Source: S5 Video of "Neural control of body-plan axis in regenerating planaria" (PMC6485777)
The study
The authors build a computer model of how signalling molecules are distributed along the body of planarians (Dugesia japonica), and compare its predictions with regeneration after cutting, drug treatment or RNAi, in one-headed worms and in worms induced to have two heads.

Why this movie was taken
It is the ordinary one-headed (1H) case of a cilia flow assay, which was also done on two-headed worms. The authors use ciliary beat direction as a readout of tissue polarity. The worm is placed ventral side up, attached to the water surface, and a little carmine powder is sprinkled on its ventral side; movement of the particles reports the flow made by the cilia. There is no fluorescent marker. One greyscale panel, taken on a Nikon AZ100M microscope. About 12 s of real time at 117 ms per frame, played faster than real time. No scale bar, clock or label; the head end is not marked. The worm itself may also move.

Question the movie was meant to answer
In which direction, or directions, do particles move along the ventral surface of a one-headed worm?

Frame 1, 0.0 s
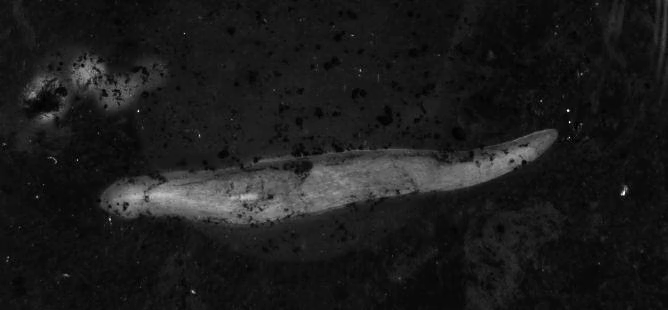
The planarian's ventral epidermis is a ciliated sheet: multiciliated cells bear many motile cilia that beat over secreted mucus, and this normally lets the worm glide head first. For that to work, each cell must anchor its basal bodies in a shared orientation, so that power strokes add up to a flow toward the tail. In planarians, other work links this orientation to planar cell polarity signalling and to the body's head-tail axis, which is why the authors use beat direction as a readout of tissue polarity. With the worm held belly up at the water surface, the cilia should push water, mucus and carmine along the body as well as, or instead of, moving the animal.

The worm is extended and gently curved, with one rounded, broader end set off by a slight narrowing and one long, tapering end. The rounded end is probably the head and the taper the tail, though no eyes or auricles confirm this. Dark carmine grains and clumps already lie on the ventral surface, including the presumed head, mid-body and near the tail, so several regions can be tested. One still frame cannot show beating or flow direction. Grains in the surrounding water offer a reference for separating ciliary transport from drift or movement of the worm itself.

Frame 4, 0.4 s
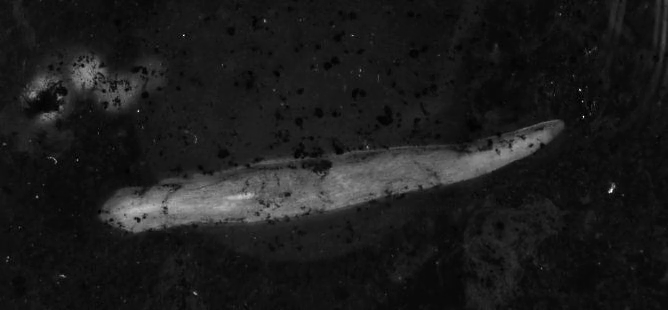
The ventral cilia are driving one coherent flow from the presumed head toward the taper. Carmine on the head, a thin line of grains spanning the neck, the large clump in mid-body and a second grain line farther back all advance the same way, each by roughly 4% of body length in about 0.35 s, in near-equal steps. This is transport over the epidermis: a pale midline streak on the anterior trunk, whose nature is unknown, shifts slightly the opposite way, and most grains out in the water stay put. The neck line keeps its form, which suggests that neighbouring cells push at similar speeds, perhaps with the grains held in a shared mucus layer.

Separately, the head swings sideways and the tail tip swings to the opposite side. Body-wall muscle probably does this, since cilia alone would not bend the body so quickly. So far no region shows reversed flow, fitting basal bodies aligned to a single axis and the earlier guess about which end is the head.

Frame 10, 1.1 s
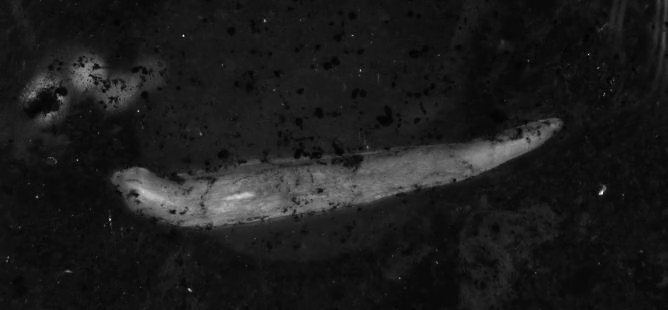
The planarian bends its head while its ventral cilia keep pumping tailward, so the two motor systems appear to run in parallel. From about 0.7 s the head turns sharply to one side, hinging near the neck, and its tip draws back slightly; longitudinal body-wall muscle is probably shortening on the inner side of the bend. Whether this is exploratory turning or a response to being held inverted cannot be told here.

The neck line of carmine nevertheless advances in nearly equal steps before and during the turn, covering about 8% of body length in 0.7 s, the same speed as before. The mid-body clump and the rear grain line keep similar pace, while the pale midline streak and the faint texture of the trunk hardly move. A paired clump on the head follows the curving head axis back toward the neck, as expected if beat direction is built into the epidermal cells rather than set by the surrounding water. No region shows headward transport on the ventral surface.

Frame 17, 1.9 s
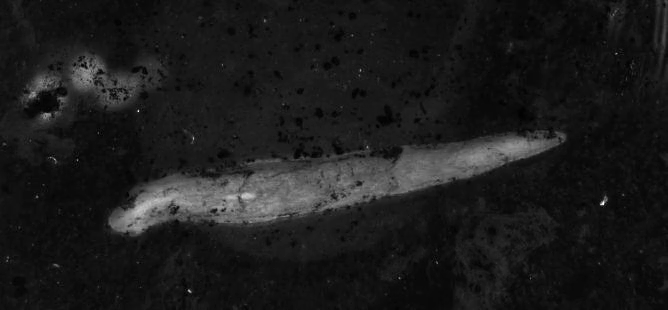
The planarian reverses its head bend while its ventral cilia keep up the same one-way transport. Between 1.1 and 1.6 s the head swings back through straight and its tip reaches forward; by 1.9 s it is bent to the opposite side and has drawn back. Longitudinal muscle probably shortens on one flank and then the other. This species is known to sway its head from side to side spontaneously while gliding (PMC6155068), so the alternation is probably that normal sway, though a reaction to being held inverted remains possible.

The neck line and mid-body clump each advance another 8-9% of body length in 0.8 s, close to their earlier speed. The neck line now lies across the pale midline streak, which has barely moved: the grains are sliding over the epidermis, not riding on shifting tissue. Head clumps also travel toward the neck whichever way the head bends, leaving the front of the head nearly free of carmine. That clearance, with no grains arriving from the tip, supports a tailward flow beginning near the head tip.

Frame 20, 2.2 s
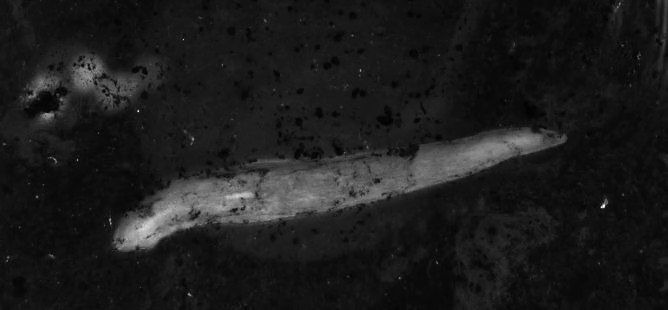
The ventral cilia keep carrying carmine tailward while the planarian deepens its head bend. The head swings farther to the same side until about 2.1 s, then its tip reaches forward slightly. Longitudinal muscle on the inner flank probably stays shortened, with circular muscle perhaps helping the tip extend.

The neck line advances about 3.5% of body length in 0.35 s, unchanged in speed, and has now passed the almost stationary pale midline structure. The mid-body clump keeps pace, and the paired head clump moves back into the neck.

The head front, nearly clear at 1.9 s, now carries fresh grains, probably swept up from the surrounding water as it turned. A small streak among them grows more distant from the tip, although part of that separation comes from the tip's advance. It is consistent with tailward-beating cilia reaching close to the anterior end, with no headward zone visible there.

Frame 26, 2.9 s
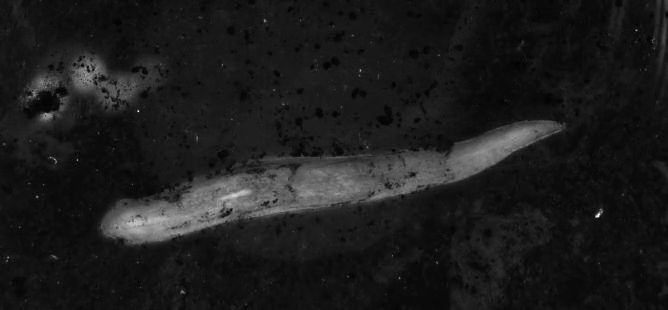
The ventral cilia keep driving carmine tailward at an unchanged pace while the planarian straightens its head. The head swings out of its bend and its tip reaches forward, quickly until about 2.6 s and then more slowly. The flexed flank's longitudinal muscle is probably relaxing as the opposite flank shortens. As the tip moves forward, the streak of grains on the head slides back toward the neck, which strengthens the case for tailward beating near the anterior end.

The neck line and the mid-body clump each advance roughly 7-8% of body length in 0.7 s, still past a nearly stationary pale midline streak. The clump has left the mid-body and now sits at a sharp border between grain-dusted epidermis and a brighter, cleaner tail, perhaps the leading edge of a carmine-laden mucus sheet carried as a unit. The rear grain line has run ahead of it along the tail: its scattered remains approach the tip, while most other grains leave the tail. This is consistent with flow running out to the tip, though the tail's own bending may hide some grains.

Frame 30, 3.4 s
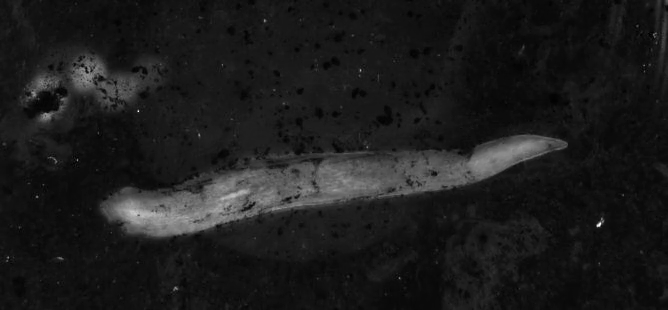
The ventral cilia continue one-way transport through the rear of the planarian while its body wall starts a new bend. The border between dusted epidermis and clean tail advances about 5% of body length in roughly 0.5 s, as does a small clump within the dusted zone, just headward of it. The neck line keeps pace, and the pale midline streak stays put. Border and clump hold their spacing, which favours a cohesive, probably mucus-bound carmine sheet and similar ciliary drive along the trunk.

A faint speck, probably the last of the rear grain line, remains on the clean tail and draws closer to the tip, so tailward beating probably extends nearly to the posterior end.

The head swings back toward the opposite flank, mostly after 3.1 s, and its front becomes uneven and dimmer, perhaps from tilting or local contraction. The tail tip swings the other way, probably under body-wall muscle. Neither movement visibly disrupts trunk flow.

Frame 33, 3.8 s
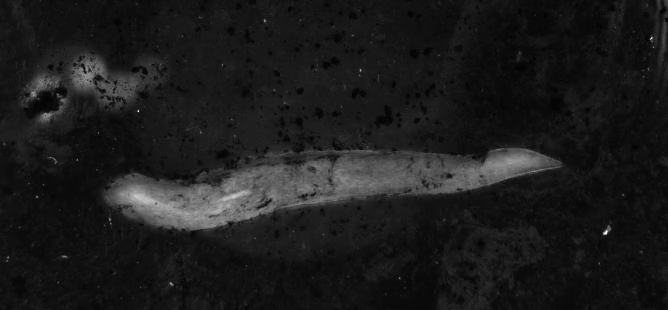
The ventral cilia keep moving carmine tailward while the planarian deepens its newest head bend. A lone grain near the front of the head now gives the clearest anterior test: it recedes from the tip in near-equal steps, by roughly 3% of body length in 0.35 s even after allowing for the head's slight withdrawal. A grain cluster behind it follows the curving head axis at a similar pace. This strengthens the case that tailward-beating cells extend close to the head end.

The neck line and the border of the dusted epidermis each advance about 3%, and the pale midline structure stays nearly still. As the border creeps back, and the tail tip draws in slightly, the clean tail shortens.

The tail swings toward the opposite flank, quickly at first and then slowing, probably under body-wall muscle. Low lobes show on both sides of the head; these could be auricles, or just its edges tilting. The faint tail speck can no longer be followed.

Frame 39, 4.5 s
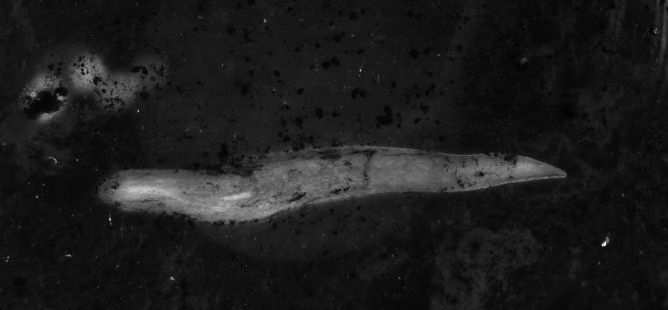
The ventral cilia keep transporting carmine tailward at a steady rate while the planarian straightens its head. The neck line and the border of the dusted epidermis each advance roughly 7% of body length in 0.7 s, and the pale midline streak stays nearly still. The grain cluster on the head goes on sliding toward the trunk, even as the tissue beneath it changes direction. By contrast, a row of grains gathers along one flank of the anterior trunk and stays parked there; these may lie in the water against the edge, beyond the reach of the ventral cilia.

The clean tail loses about two fifths of its length, though its tip now reaches slightly backward. The shrinkage therefore comes from the advancing sheet, not from the tail drawing in as it had partly done before.

The head unbends mainly until 4.4 s, then its tip reaches forward. The shortened flank's longitudinal muscle is probably relaxing, with circular muscle helping the extension. The side lobes flatten as it straightens, but on both flanks they sat at a similar distance, about 7% of body length, behind the tip. That fits paired auricles seen at a changing tilt, though folded margins are not excluded.

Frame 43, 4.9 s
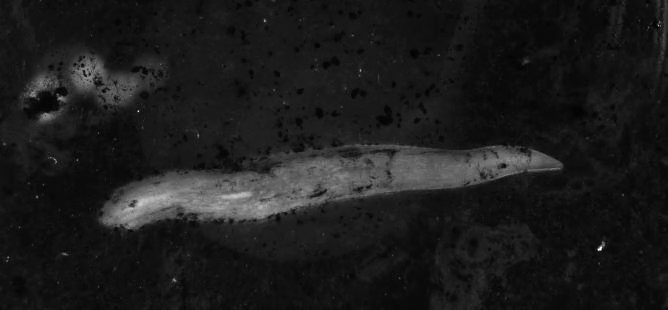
The ventral cilia maintain tailward transport along the planarian as its head swings into another bend, fastest between about 4.6 and 4.8 s. Longitudinal muscle on the inner flank is probably shortening. A ragged lobe appears on that flank as the head bends, about as far behind the tip as the earlier lobes; it may be an auricle tilted into view or a folded margin.

A grain cluster that starts just behind the head tip recedes from it by roughly 4% of body length in under 0.5 s. Because the tip swings mainly sideways and the cluster moves back in fairly even steps, ciliary transport explains this better than head withdrawal and shows tailward drive almost to the anterior end.

The neck line and the clump near the rear each advance about 5%, past a stationary midline streak. The dusted border gains only about 3-4%, and the clump closes on it. The carmine sheet is therefore less rigid than I suggested, or the bending tail shortens the apparent distance; slower flow near the tail tip is also possible.

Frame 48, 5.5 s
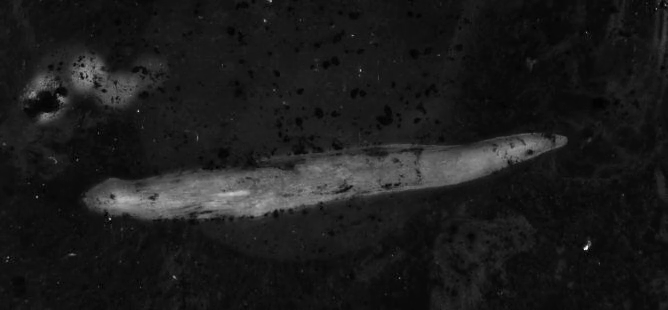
The ventral cilia keep moving carmine tailward while the planarian straightens and extends its head, so grains and tissue now travel in opposite directions. A grain first visible at the head tip at 5.1 s moves back in modest, fairly even steps as the tip reaches forward, opening a gap of roughly 5% of body length in under 0.5 s. The cluster behind it keeps nearly the same spacing. The neighbouring head cells therefore probably drive similar flow, beginning almost at the tip.

The neck line and rear clump each advance about 6%, with the midline structure stationary. The dusted border now keeps pace, which weakens my suggestion of slower flow near the tail and favours bending as the cause of its apparent lag. Only a sliver of clean tail remains.

The tail swings sideways as the head unbends, mostly by 5.4 s. Relaxation of the shortened flank, helped by circular muscle, probably straightens the head; a low lobe then appears on the opposite flank as a slight new bend begins.

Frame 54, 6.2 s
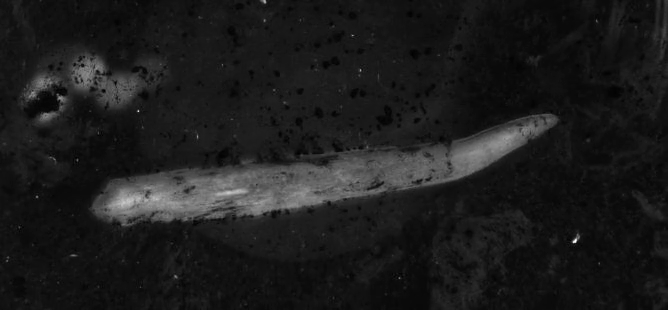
The ventral cilia have carried the leading edge of the dusted zone to the end of the planarian. Its foremost grains reach the tail tip by about 5.8 s, still darken its ragged edge at 6.0 s, and can no longer be made out there by 6.2 s. They probably leave the tip or pass over its edge, but no grain is clearly visible being shed into the water. This is the best evidence so far that tailward beating extends essentially to the posterior end.

The neck line, now far back on the trunk and still intact, advances about 6-7% of body length in even steps past the stationary midline streak. The streaks on the tail cover less distance, but the tip draws back toward them by about 2% while swinging sideways, so tail shortening may explain much of their lag.

The head withdraws slightly and turns to the flank opposite the tail, mostly after 5.8 s, probably through longitudinal muscle shortening. Head grains still travel toward the trunk, with no reversed flow at either end.

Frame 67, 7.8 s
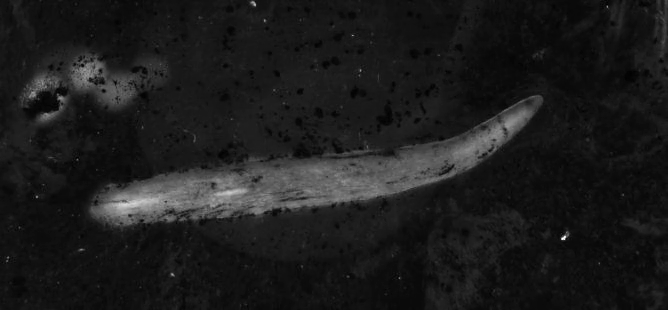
The ventral cilia sustain tailward transport while the planarian sweeps its head through almost a full side-to-side cycle. The head swings toward one flank until about 7.1 s, crosses back quickly to the other by 7.5 s, then begins to straighten, probably as longitudinal muscle on opposite sides alternates. A grain clump on the anterior trunk still travels steadily toward the tail, by roughly 10% of body length in 1.1 s, so the turning does not visibly interrupt ciliary drive.

The neck line, now on the tail, advances about 13% in 1.6 s and tilts slightly. A large clump following it, which was on the head at about 0.7 s and has since crossed the trunk, gains about 15% and closes in. The tail tip draws back by a few percent as it bends, so local shortening may explain this convergence, though slower flow near the tip remains possible. The streaks beyond the line disappear at the tip, leaving cleaner epidermis; they probably leave or pass over the edge. No grains return headward.

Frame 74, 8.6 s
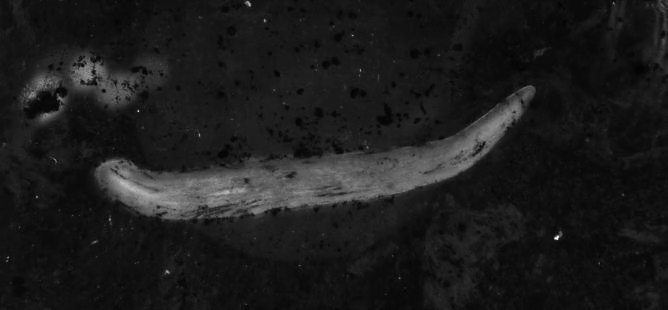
The planarian turns its head sharply toward one flank while its ventral cilia keep transporting carmine tailward. The head first straightens and reaches forward slightly until about 8.0 s, then bends quickly between 8.2 and 8.5 s and changes less after that. Longitudinal muscle on the inner flank is probably shortening. A bump shows there briefly at 8.4 s, perhaps a tilted auricle or a folding margin.

The clump on the anterior trunk advances about 7-8% of body length in 0.8 s, before and during the turn, and passes the almost stationary pale midline streak. The large clump that began on the head, now entering the tail, covers a similar distance, so drive remains comparable along the trunk.

A thin dark streak on the head curves with the bending axis and extends farther toward the trunk. If it is carmine rather than a skin fold, ciliary flow is following the local tissue axis. The tail tip draws back by about 2%, so crowding of grains there need not mean slower cilia.

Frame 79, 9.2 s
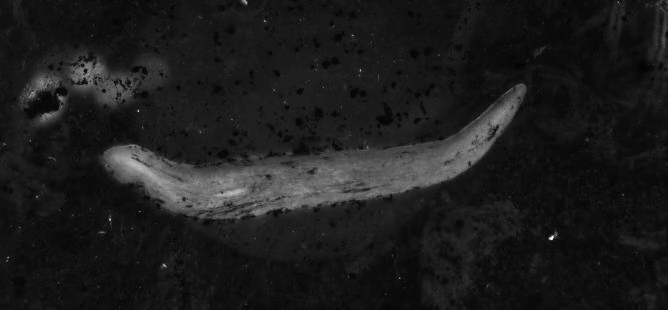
The planarian reverses the bend at the front of its head before its neck has straightened, so the anterior body takes an S-shape while the ventral cilia keep carrying carmine tailward. The head bends further until about 8.8 s, then its front turns back toward the opposite flank. A notch and low lobe deepen on that flank from 8.9 s. Longitudinal muscle is probably shortening there while the neck muscle on the other side stays shortened, which implies local control along the body wall.

The dark head streak slides toward the trunk around the bent neck, and it separates into pieces. That favours carmine over the skin fold I considered earlier, and supports flow following the local tissue axis. The clump on the trunk and the one on the tail each advance roughly 4-5% of body length in 0.6 s, perhaps slightly slower than before, while the pale midline structure stays put. The tail tip draws back about 2%, adding to the clump's approach to it.

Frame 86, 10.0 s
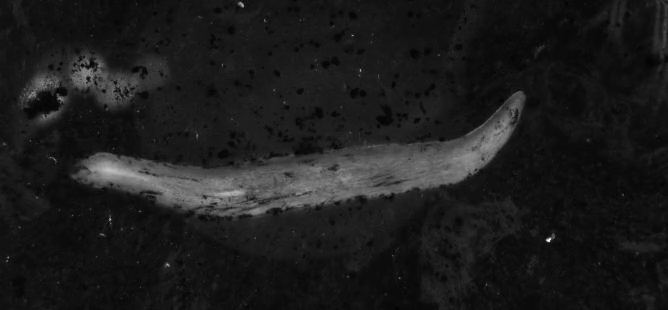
The planarian lengthens and straightens its front end, resolving the S-shape, while its ventral cilia keep carrying carmine tailward. The head tip reaches forward by roughly 6-7% of body length, with the clearest advance between 9.4 and 9.6 s, and the notch and side lobe flatten. The neck muscle on the shortened side is probably relaxing, with circular muscle helping to extend the head.

The broken head streak hardly moves relative to the surrounding water until about 9.8 s, yet the head slides forward beneath it, so the gap to the tip roughly doubles. Neck stretching may add to this, but the extending tissue does not drag the grains forward. Fresh dark material at the head tip by 9.9 s is probably newly collected carmine.

The trunk clump gains only about 4%, roughly half its earlier pace, and other grains on the anterior and middle trunk slow alike. The trunk tissue itself holds still, so headward body movement does not explain this; weaker ciliary drive or extra mucus drag probably does. The tail clump advances almost to the tip, again fitting tailward flow there.

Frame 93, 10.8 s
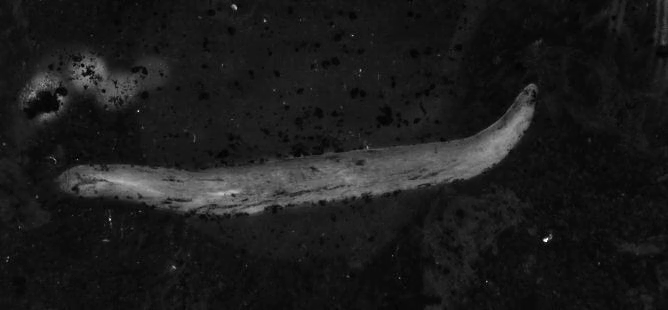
The planarian lengthens at both ends while its ventral cilia keep carrying carmine tailward. The head tip reaches forward by about 3% of body length, and the tail tip extends backward by about 2-3%, yet the trunk tissue and the pale midline streak stay nearly still. Circular muscle contracting as longitudinal muscle relaxes would explain this better than the whole worm gliding forward, although unbending adds some reach. The head front also becomes broader and rounder after 10.4 s.

The broken streak behind the head and the trunk clump each move back about 5%. The trunk clump is still slower than before about 9 s, but it and its neighbours are gaining speed again by the end. Such a partial recovery is easier to explain by a passing change in ciliary drive or local mucus drag than by steady fatigue.

The dark line on the head falls farther behind the tip, though a skin crease could contribute to it. The tail clump closes on the retreating tip, showing that tailward transport there does not depend on tail shortening.

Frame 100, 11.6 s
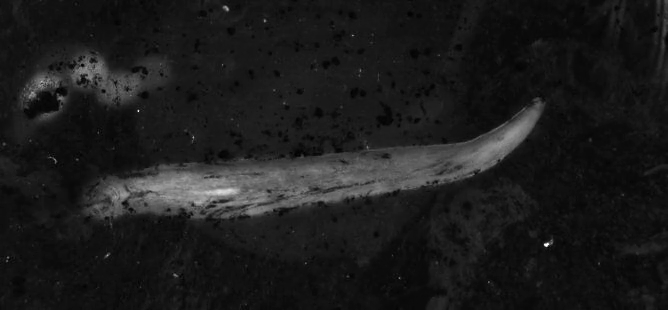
The planarian pulls back its front end while its ventral cilia keep carrying carmine tailward. The head tip holds nearly still until about 11.0 s, then withdraws by roughly 5% of body length. Curved transverse ridges on the front of the head, faintly visible before the tip moves, become distinct as it shortens and broadens. Longitudinal muscle probably contracts there and may buckle the epidermis, but folds in a carmine-laden mucus layer would look similar. The head front also dims and becomes ragged, perhaps because it tilts away from the water surface.

The dark clump and branched line on the head travel back about 10%, twice as far as the tip, so withdrawal alone does not explain their movement. A crease may contribute to the branched line, but the clump is better explained by ciliary transport.

Trunk grains have sped up: the marked clump gains 6-7%, and grains just behind the head gain more, probably helped by its withdrawal. Toward the rear of the trunk they become slower again. The tail straightens and its clump has largely gone from the tip, probably shed or carried over the edge. Head, trunk and tail thus still show one head-to-tail flow, as expected for a single polarity axis.

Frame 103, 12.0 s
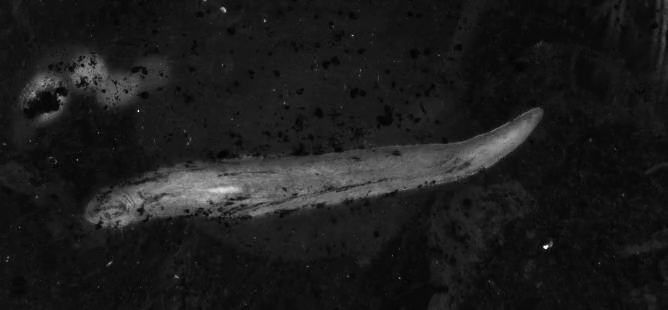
The planarian turns its head toward one flank, then rounds out the tip, while its ventral cilia keep carrying carmine tailward. The head swings mostly by 11.8 s, probably through longitudinal muscle shortening on that flank. Its tip then edges forward, and the front becomes bright and well defined again, which fits the earlier idea that it had tilted.

The branched line on the head moves back in fairly even steps, by roughly 3% of body length in 0.35 s, even as the tip advances. The curved ridges travel with it, so my reading of them as buckled epidermis now looks less likely; they may be folds in carmine-laden mucus pushed by cilia, though local tissue shortening could contribute.

Trunk streaks advance about 2-3% past the stationary midline structure, and the tail tip loses its last dark grains. To the end of the movie, transport remains one-way from head to tail, supporting a single polarity axis in this one-headed worm.

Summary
The planarian's ventral multiciliated cells beat together, probably moving carmine in a shared mucus layer, while body-wall muscle independently bends the body. From 0.4 s, grains on the head, trunk and tail all moved from the rounded, presumed head toward the taper, at about 10% of body length per second on the trunk. Trunk tissue texture barely moved, so the grains were sliding over the epidermis. A line of grains at the neck passed a nearly stationary pale midline streak by about 2.2 s and reached the tail by 7.8 s. A mid-body clump became the border between dusted and clean epidermis, which reached the tail tip near 5.8 s.

The head meanwhile swung repeatedly from side to side, made an S-bend by 9.2 s, then extended and withdrew, probably through alternating longitudinal and circular muscle contraction. Spontaneous head sway is normal in this species (PMC6155068). Transport persisted through every bend. The trunk slowed to about 6% per second between roughly 9 and 10.4 s, then recovered to about 9%, though its rear was slower again at the end. From about 4 s, grains lining one flank stayed parked, perhaps in the water beside the worm. No sustained reversal appeared by 12.0 s.

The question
Particles move in one direction along the ventral surface, from presumed head to tail. The movie answers this clearly for this worm. The trunk shows it best: from 0.0 to 4.9 s, the neck line and the mid-body clump that formed the dusted border advance past stationary tissue. Grains receding from the head tip (3.4-3.8 and 5.1-5.5 s) and the border reaching the tail tip (5.5-6.0 s) extend the result almost to both ends. In the companion movie of a two-headed worm, flow instead converges from both heads toward the middle. Head identity here rests on shape, active turning and lobes that may be auricles, since no eyes were seen. Beating itself is not resolved, and a single polarity axis is inferred from transport. This movie alone cannot show what sets that axis.

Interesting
1. Trunk transport slowed for about 1.5 s and then picked up, while the head was extending. Neural input to the cilia may have changed, or loaded mucus may have added drag; recovery argues against simple fatigue. I am fairly sure of the slowing, unsure of the cause. High-speed imaging of beat frequency alongside bead tracking, with fresh and washed mucus, could separate these.

2. Grain lines kept their form over long distances, and curved ridges travelled back on the head at 11.6-12.0 s. This suggests a cohesive mucus sheet that can fold, though tissue wrinkling could explain the ridges. I am fairly sure of the cohesion, unsure about the ridges. Labelled mucus and separate epidermal landmarks would test it.

3. Flow followed the bending head and continued while it extended and withdrew, and the trunk did not glide forward. Ciliary drive may run largely independently of turning, with surface attachment or drag balancing thrust. I am fairly sure of the first, unsure of the second. Blocking muscle activity and measuring flow and force would test both.

